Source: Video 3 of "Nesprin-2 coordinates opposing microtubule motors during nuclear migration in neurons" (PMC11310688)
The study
The authors use cultured mouse cerebellar granule cells to study how the nucleus is moved as young neurons migrate, and what part is played by Nesprin-2, a nuclear envelope protein, and the microtubule motors dynein and kinesin-1.

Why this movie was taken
To compare cells from wild-type and Nesprin-2 mutant mice, and mutant cells given Nesprin-2 fragments. Cells are in reaggregate culture. The first part shows WT (top) and Nesp2 mutant (bottom), expressing EGFP (green) and DsRed-NLS (magenta, nucleus). A later part shows mutant cells expressing DsRed-NLS (magenta) and an mNeonGreen-tagged fragment (green): SR48-KASH (top), SR48-5A-AAVV-KASH (middle; putative dynein-dynactin-binding motifs mutated) or SR48-LEAA-KASH (bottom; kinesin-1-binding motif mutated). Left: merged colours; right: the same cells, magenta only. Spinning-disk confocal, one frame per 30 s for 1 h; the printed clock is in minutes and probably restarts for the later part. Scale bar 5 µm.

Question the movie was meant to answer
How does the nucleus behave over an hour in each of the five conditions, and do they differ?

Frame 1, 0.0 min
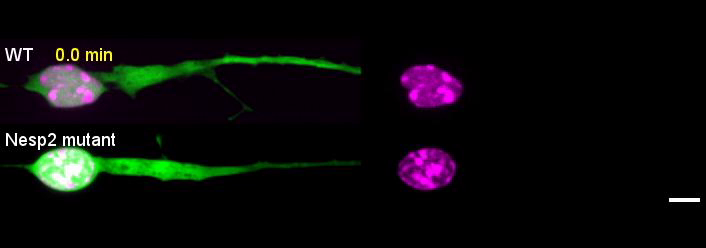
Each cell is a young granule neuron, and its hardest task in migrating is to bring along the nucleus, its largest and stiffest cargo. The leading process extends ahead, and the nucleus then follows, usually in bursts. From other work, Nesprin-2 sits in the outer nuclear membrane, where its KASH domain binds SUN proteins and so couples the nucleus to the cytoskeleton. Its cytoplasmic part can recruit dynein and kinesin-1, which pull in opposite directions along microtubules. The first comparison asks what the nucleus does without normal Nesprin-2; the later fragments ask which motor link matters.

Both neurons start polarized: EGFP fills a thick leading process in front of the nucleus and a thin trailing process behind it. The process is swollen just ahead of each nucleus, a region that in migrating neurons commonly holds the centrosome and Golgi. So losing Nesprin-2 has not stopped this mutant cell from building a leading process. The DsRed-NLS nuclei, about 9–10 µm long, differ in shape. The WT nucleus is notched and narrows toward the leading process, perhaps because it is under local force, whereas the mutant nucleus is a smooth oval. The bright clumps inside are probably condensed chromatin, useful landmarks for rotation. One frame cannot show whether either nucleus is moving.

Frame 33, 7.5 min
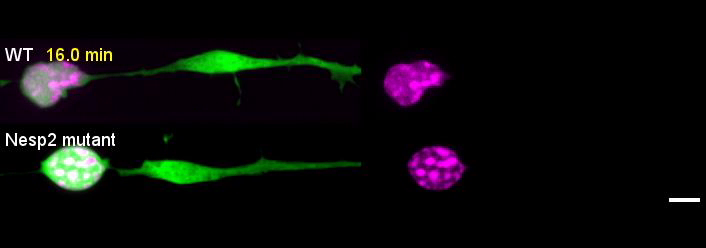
Both neurons are extending the front of the cell ahead of a nucleus that has not yet followed. By 16 min on the printed clock, the WT swelling has advanced roughly 12 µm, leaving a long, thin neck, while its nucleus edged forward 1.5 µm by 5.5–6.5 min and then slipped back about 4.5 µm, ending nearly 3 µm behind its start. Much of that retreat comes in the last 2 min, so a force toward the rear, or recoil from a released pull, acts on it even as the front moves away. The mutant swelling advances less, and its nucleus shifts forward only 1–2 µm, nearly all at the very start, then wavers. So neither nucleus is yet being carried forward, and advance alone would not mark the WT cell as the better migrator.

Nuclear deformation separates them. The WT nucleus changes from notched to teardrop, oval and teardrop again, then bends into a lobed body with a narrow front at the neck. Its chromatin clumps rearrange between views, suggesting turning. These changing points and dents fit local, shifting forces on the envelope, probably from motors linked through Nesprin-2, although actomyosin squeezing could contribute. The mutant nucleus stays a rounded oval with only small, brief tips toward the process; its clumps also rearrange, so it is not rotationally frozen.

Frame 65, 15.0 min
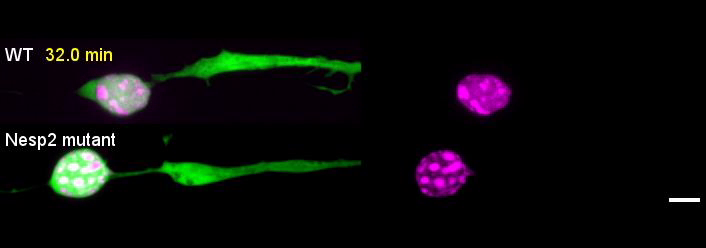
The WT nucleus now makes its delayed jump: it advances about 7 µm between 16 and 18.5 min, another 4 µm by 21.5 min and nearly 4 µm more by 25 min, over 14 µm in all. The swelling ahead stays roughly in place, so the neck shortens from about 16 to 5 µm as the nucleus catches up. At 21.5 min a fine nuclear spike points into the neck, and EGFP-filled cytoplasm forms a cone behind the nucleus. Both favour pulling from the front, probably by dynein, though rear contraction could still help. The nucleus then becomes knobbly and slips back about 4.5 µm between 25 and 30.5 min, stretching as it goes, before recovering just over 1 µm. Losing a third of the jump suggests that forward pull lapsed while opposing motors or elastic recoil drew it back. Its chromatin clumps keep rearranging, consistent with turning.

The mutant nucleus rocks back and forth and gains only about 1 µm, while its swelling pulls away and the neck lengthens. It keeps a small tip toward the neck, so some forward force probably still reaches it. Its chromatin pattern is largely preserved, indicating little rotation here. Translocation now separates these two cells.

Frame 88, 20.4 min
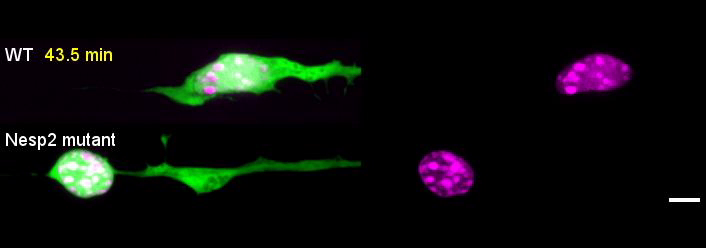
The WT neuron makes a second, larger nuclear advance, about 17 µm so far, and the nucleus finally enters the swelling. It creeps forward about 7–8 µm by 38 min on the printed clock, while the swelling itself moves ahead a few micrometres, and nearly stalls until 39.5 min. By 41.5 min it has pushed a finger about 3 µm long into the neck. Its front then pours through: the nucleus is drawn out to about 14 µm long and waisted at 42.5–43 min, and by 43.5 min the body has moved another 8 µm, still travelling. The narrow front leading the body, with cytoplasm left trailing behind, favours concentrated forward pulling, probably by dynein linked through Nesprin-2, although contraction squeezing the nucleus into the neck remains possible. Its chromatin clumps shift repeatedly before the jump, consistent with turning.

The mutant nucleus wavers with less than 1 µm net gain. It too draws out a small forward tip, clearest at 38–41.5 min, but this rounds off without the body following. Some force or neck constriction therefore still deforms it, but here it is not converted into transport. Its chromatin pattern changes several times in this stretch, so turning or tilting continues without Nesprin-2 even though travel does not.

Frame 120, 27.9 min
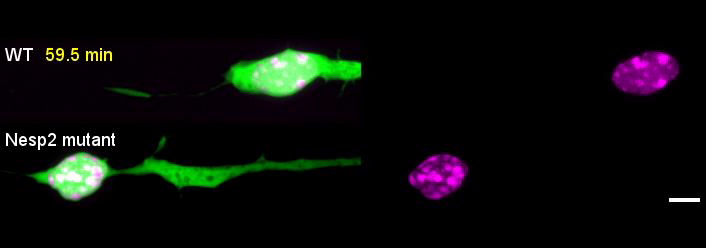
The WT nucleus first completes the jump already under way, covering its last 5 µm within a minute by 44.5 min on the printed clock, so passage through the neck took about 3 min and peaked near 7 µm/min. Now inside the former swelling, it slips back almost 3 µm by 51.5 min, then makes a third, slower advance of about 6 µm, for a net gain near 8 µm. It relaxes from its stretched shape, and its chromatin clumps keep rearranging, so turning probably continues. The soma's rear draws in after the jump, leaving a thin trailing strand with an EGFP-filled bead. This suggests actomyosin-driven retraction following the nucleus, although thick cytoplasm behind the nucleus argues against the rear membrane simply pushing it.

The mutant nucleus rocks and ends about 1 µm behind where it began, still separated from its swelling by the neck, and the swelling now eases back 2–3 µm rather than pulling further away. The nucleus elongates near 54 min and then becomes bumpy, while its chromatin pattern shifts, so forces still deform and perhaps tilt it without transporting it. Over the hour, this WT nucleus has advanced about 35 µm; the mutant's, only a couple.

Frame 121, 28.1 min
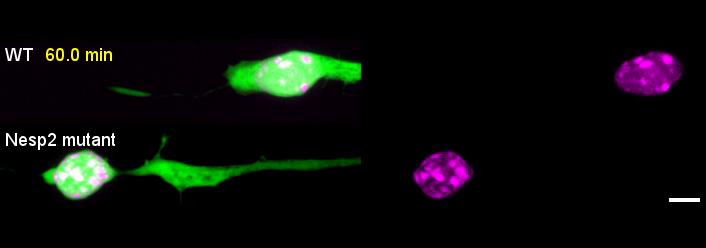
In this last half-minute of the hour, both nuclei shift forward slightly, but neither makes a new jump. The WT nucleus gains about 0.5 µm inside the former swelling, keeping its oval shape and most of its chromatin pattern, while its trailing bead stays put. This is consistent with its third advance tailing off.

The mutant nucleus moves about 0.7 µm toward the neck, a step within its usual rocking range. Its chromatin clumps keep their arrangement, so it shifts with little rotation, and its front becomes a blunt point where it meets a thinner neck. Meanwhile the EGFP-filled cytoplasm behind it changes from a tapered cone to a short, rounded knob. Rear contraction could therefore have nudged this nucleus without Nesprin-2, although a residual pull from the front is also possible. One step cannot distinguish them, and the nucleus remains outside the swelling, so the contrast between these two cells stands.

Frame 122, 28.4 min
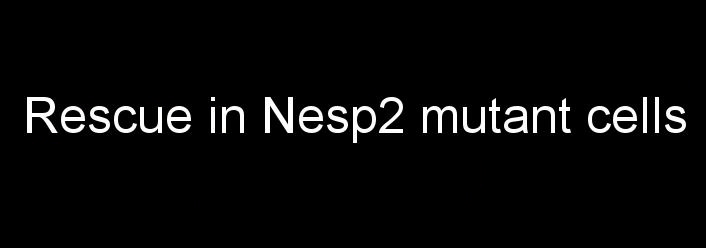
No cells are visible here: a title card ends the first comparison and introduces rescue in Nesprin-2 mutant neurons, so it adds no evidence about nuclear movement.

The next neurons all lack normal Nesprin-2 and receive a short version, SR48-KASH. Its KASH domain should anchor it in the outer nuclear membrane, while the retained cytoplasmic part should bind motors. If that link is enough, the intact fragment should restore advances like those of the WT nucleus. If dynein provides the forward pull, mutating its putative binding motifs should leave the nucleus lagging. Losing kinesin-1 binding could instead spare advance but alter back-slips or turning, or impair advance if both motors are needed. These are predictions; "rescue" names the test, not its outcome.

The mNeonGreen signal will report the fragment, probably at the nuclear rim, rather than filling the cell as EGFP did, so leading processes may be harder to see.

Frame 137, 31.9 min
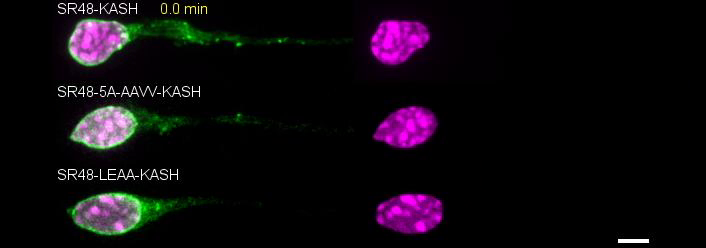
The rescue test begins with three Nesprin-2 mutant neurons, their clock restarted at 0 min, and each fragment reaches its target: mNeonGreen outlines every nucleus, as expected for a KASH-anchored protein. Any difference in movement is therefore unlikely to come from a gross failure to reach the envelope. Contrary to my earlier expectation, fragment signal also fills the cytoplasm ahead of each nucleus and dots the leading process, probably in ER membrane continuous with the envelope, so all three cells show their polarity.

The SR48-KASH nucleus has a round rear and a blunt lobe facing the leading process, with bright fragment spots along its front edge, perhaps sites of concentrated pulling. The dynein-site mutant's nucleus instead has a rounded front and a pointed rear. Unopposed kinesin-1 could draw it backward, but a narrow cell rear could also shape it. The LEAA nucleus is a blunt oval behind a fragment-rich cone of cytoplasm. These are starting shapes; movement must test them.

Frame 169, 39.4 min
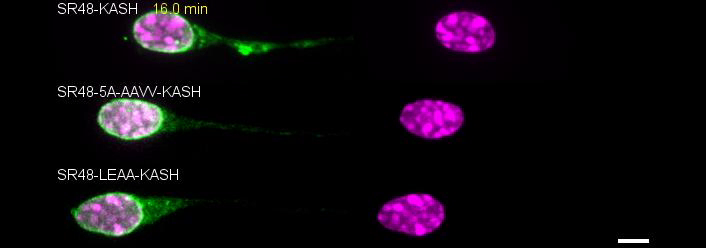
Intact SR48-KASH restores a WT-like nuclear jump in this Nesprin-2 mutant neuron. Its nucleus gains about 10–11 µm in 16 min, with the fastest step, around 5 µm, between 5.5 and 8 min. It leads with a narrowed front, stretches to over 12 µm, then rounds up and creeps, while its chromatin clumps rearrange during the jump, consistent with turning. The fragment-rich swelling first advances, then slips back slightly, and the neck shortens. A short, KASH-anchored motor link thus appears sufficient for transport here, probably by pulling from the front.

The dynein-site mutant is not immobile: its nucleus gains over 3 µm in the first 3.5 min, slips back about 1 µm, wavers with no net gain until 13.5 min, then gains about 1.5 µm, about 4 µm overall. Its rear point blunts and briefly dents, which weakens my suggestion of steady backward kinesin-1 pulling; residual dynein or rear contraction could drive these steps. Its chromatin pattern is largely preserved.

The LEAA nucleus gains less than 0.5 µm, with little chromatin change until a modest shift at the end. This hints that kinesin-1 aids advance rather than simply opposing it, but each condition is one cell.

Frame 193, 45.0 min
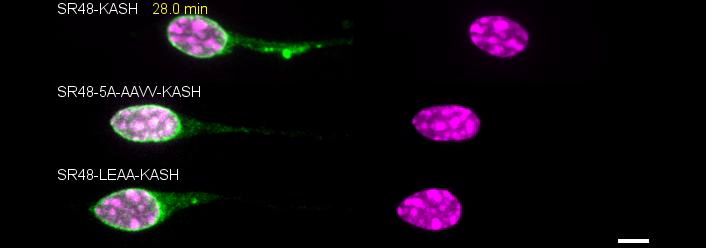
Intact SR48-KASH keeps the nucleus travelling, now as a repeated creep rather than a jump. It gains about 5–6 µm between 16 and 28 min in unequal steps, with a slight back-slip at the end. The nucleus skews and its chromatin clumps shift, consistent with turning under changing local forces. Fragment-bright spots in the leading process split and move ahead, so the front of the cell is advancing again.

The dynein-site mutant's nucleus gains about 2.5 µm by 20–22 min, lengthening as it goes, then slips back about 1 µm and partly recovers: some force arrives but is poorly sustained.

The LEAA nucleus is no longer stalled. It creeps forward almost 3 µm with few reversals, its front rounding and its rear tapering as its chromatin shifts modestly. This tempers my hint about kinesin-1: losing its binding slows this nucleus without blocking advance, probably leaving dynein or rear contraction to drive it. Its pointed rear, formed without kinesin-1 binding, also suggests that rear points can come from a trailing attachment or narrow cell rear.

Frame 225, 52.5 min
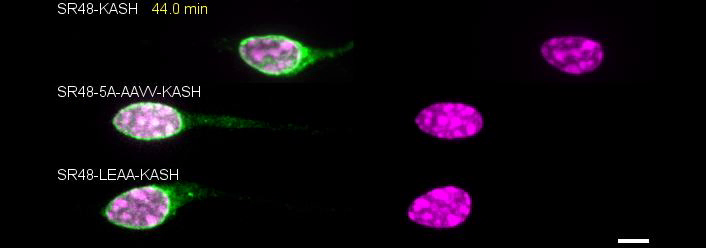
Intact SR48-KASH drives another full translocation cycle. Its nucleus stalls and rounds until 33.5 min, then gains about 10 µm by 41.5 min and slows, nearly 12 µm in all. The fragment-bright spots slip back about 3 µm toward the nucleus as it approaches them, then merge with the dense fragment signal at its front. During the advance the nucleus stretches to about 12 µm and is dented on one side, suggesting uneven pulling or squeezing at the neck entrance. Fragment-positive dots, probably envelope folds, lie near the nuclear front at 29.5–31 min, in its middle by 33.5 min and at its rear by 41.5 min; if the same structure is followed, it sweeps back across the nucleus as the whole moves forward, as expected if the nucleus rolls along its direction of travel.

The dynein-site mutant's nucleus rocks by about 1 µm but nets only 0.5 µm, its oval shape preserved, so forces reach it without sustained transport. The LEAA nucleus creeps slightly, stalls from about 30.5 to 41.5 min, then steps forward about 1 µm, tilting as it goes. Its earlier creep was therefore also intermittent. In these cells, efficient repeated advance needs both motor-binding sites; neither mutation abolishes movement.

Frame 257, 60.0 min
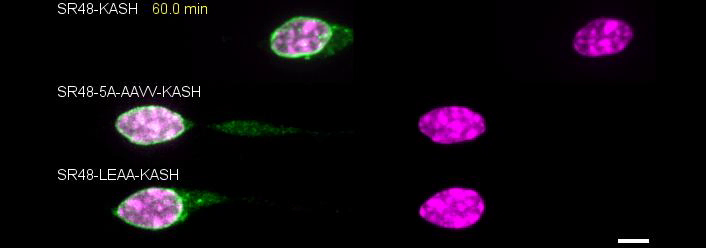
Intact SR48-KASH keeps carrying its nucleus forward at a gentler pace, about 5 µm along the process: nearly 2 µm by 46.5 min on the printed clock, a near-stall with rounding until 52 min, then a steady 2–3 µm more. Its long axis swings and its chromatin clumps rearrange, consistent with turning. Its leading process leaves the panel, so front advance cannot be judged.

In the dynein-site mutant, the front separates from the nucleus: a fragment-positive swelling gathers and moves ahead, leaving a thin neck by 53–54 min. The nucleus stretches and shifts nearly 2 µm forward by 50 min, slips back 2.5–3 µm by 57.5 min with a pointed rear, then partly recovers. Remaining kinesin-1 binding or elastic recoil could drive the slip.

The LEAA nucleus creeps about 2 µm by 52 min, then stalls. Over the hour, SR48-KASH carries its nucleus about 33 µm, close to WT; each mutant manages about 7 µm. They fall short differently: the dynein-site mutant's nucleus loses nearly half of its forward steps to back-slips, whereas the LEAA nucleus rarely reverses but seldom moves. In these single cells, both motor links therefore appear to support sustained transport.

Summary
A migrating granule neuron extends its leading process first and then brings its stiff nucleus after it. Nesprin-2 couples the nuclear envelope to microtubule motors. By the printed clock, the WT swelling advanced while the nucleus lagged, even slipping back, until 16 min. The nucleus then jumped over 14 µm by 25 min, slipped back 4.5 µm, crept forward, and jumped another 13 µm through the neck into the swelling between 41.5 and 44.5 min. After a small slip it gained about 6 µm more. Narrow nuclear fronts led the jumps, favouring pulling from ahead, although contraction could contribute. The Nesprin-2 mutant still moved its swelling forward a few micrometres, but its nucleus rocked and stayed behind the neck, which lengthened until about 36 min.

After the clock restarted, SR48-KASH restored advance in a mutant neuron: 10–11 µm by 16 min, 5–6 µm more by 28 min, nearly 12 µm more by 44 min, mostly between 33.5 and 41.5 min, then a slower 5 µm. The dynein-site mutant's nucleus made short gains, stalls and back-slips. The kinesin-site mutant's nucleus barely moved until 16 min, then crept intermittently.

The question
The five nuclei differ. Net advance over the hour was about 35 µm in WT, 2.5 µm in the Nesprin-2 mutant, 33 µm with SR48-KASH, and about 7 µm with either motor-site mutation. WT and SR48-KASH nuclei moved in repeated advances with changing shapes; the others rocked, slipped or crept. The movie answers clearly for these cells but only partly for the conditions, with one neuron each and no motors or microtubules labelled. The study's first movie agrees in direction: in reaggregate culture, the control nucleus gained about 17 µm, cells with dynein-blocking constructs about 0 and 4 µm, and cells with kinesin-1-blocking constructs about 11 and 6 µm, again one cell each. Compare 0 with 44.5 min in the first part, and 0 with 60 min in the rescue. Both motor links appear to aid transport, but neither mutation abolishes movement. Kinesin-1 need not simply oppose dynein: microtubules around granule cell nuclei seem to be of mixed polarity (PMC7080992), so either motor could pull forward.

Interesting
1. The cell front can advance without its nucleus: the Nesprin-2 mutant's swelling pulled away until the neck was about 8 µm long, then eased back to about 5 µm, and the dynein-site mutant's pulled away late on. Nesprin-2 may be needed to couple the nucleus to this region rather than to advance it. Moderately sure; label centrosome and nucleus and measure their separation in many cells.

2. The two motor-site mutants travel equally little but fail differently. Without the dynein sites, the nucleus stretches and loses nearly half its forward steps to back-slips; without kinesin-1 binding, it stalls and creeps, losing about a sixth. SR48-KASH loses almost none. Dynein may sustain forward pull, while kinesin-1 helps reposition or free the nucleus. Low confidence; track many nuclei and combine the two mutations.

3. Turning and travel can come apart. Chromatin clumps rearranged most in WT; the stalled Nesprin-2 mutant nucleus rearranged about as much as the travelling SR48-KASH one, the dynein-site mutant's less, and the kinesin-site mutant's hardly at all. Other work proposes that transient forces at points on the envelope turn the nucleus when off-centre and move it when their sum acts through the centre (PMC7080992). If so, the Nesprin-2 mutant still feels scattered forces, perhaps through other linkers, but not a sustained net pull. The near-frozen kinesin-site nucleus hints that kinesin-1 helps turning, but one of the kinesin-1-blocked nuclei in the first movie rearranged strongly, so confidence is low. Tilting or deformation could look similar; fast 3D tracking of chromatin and envelope marks, with acute motor inhibition, would test this.

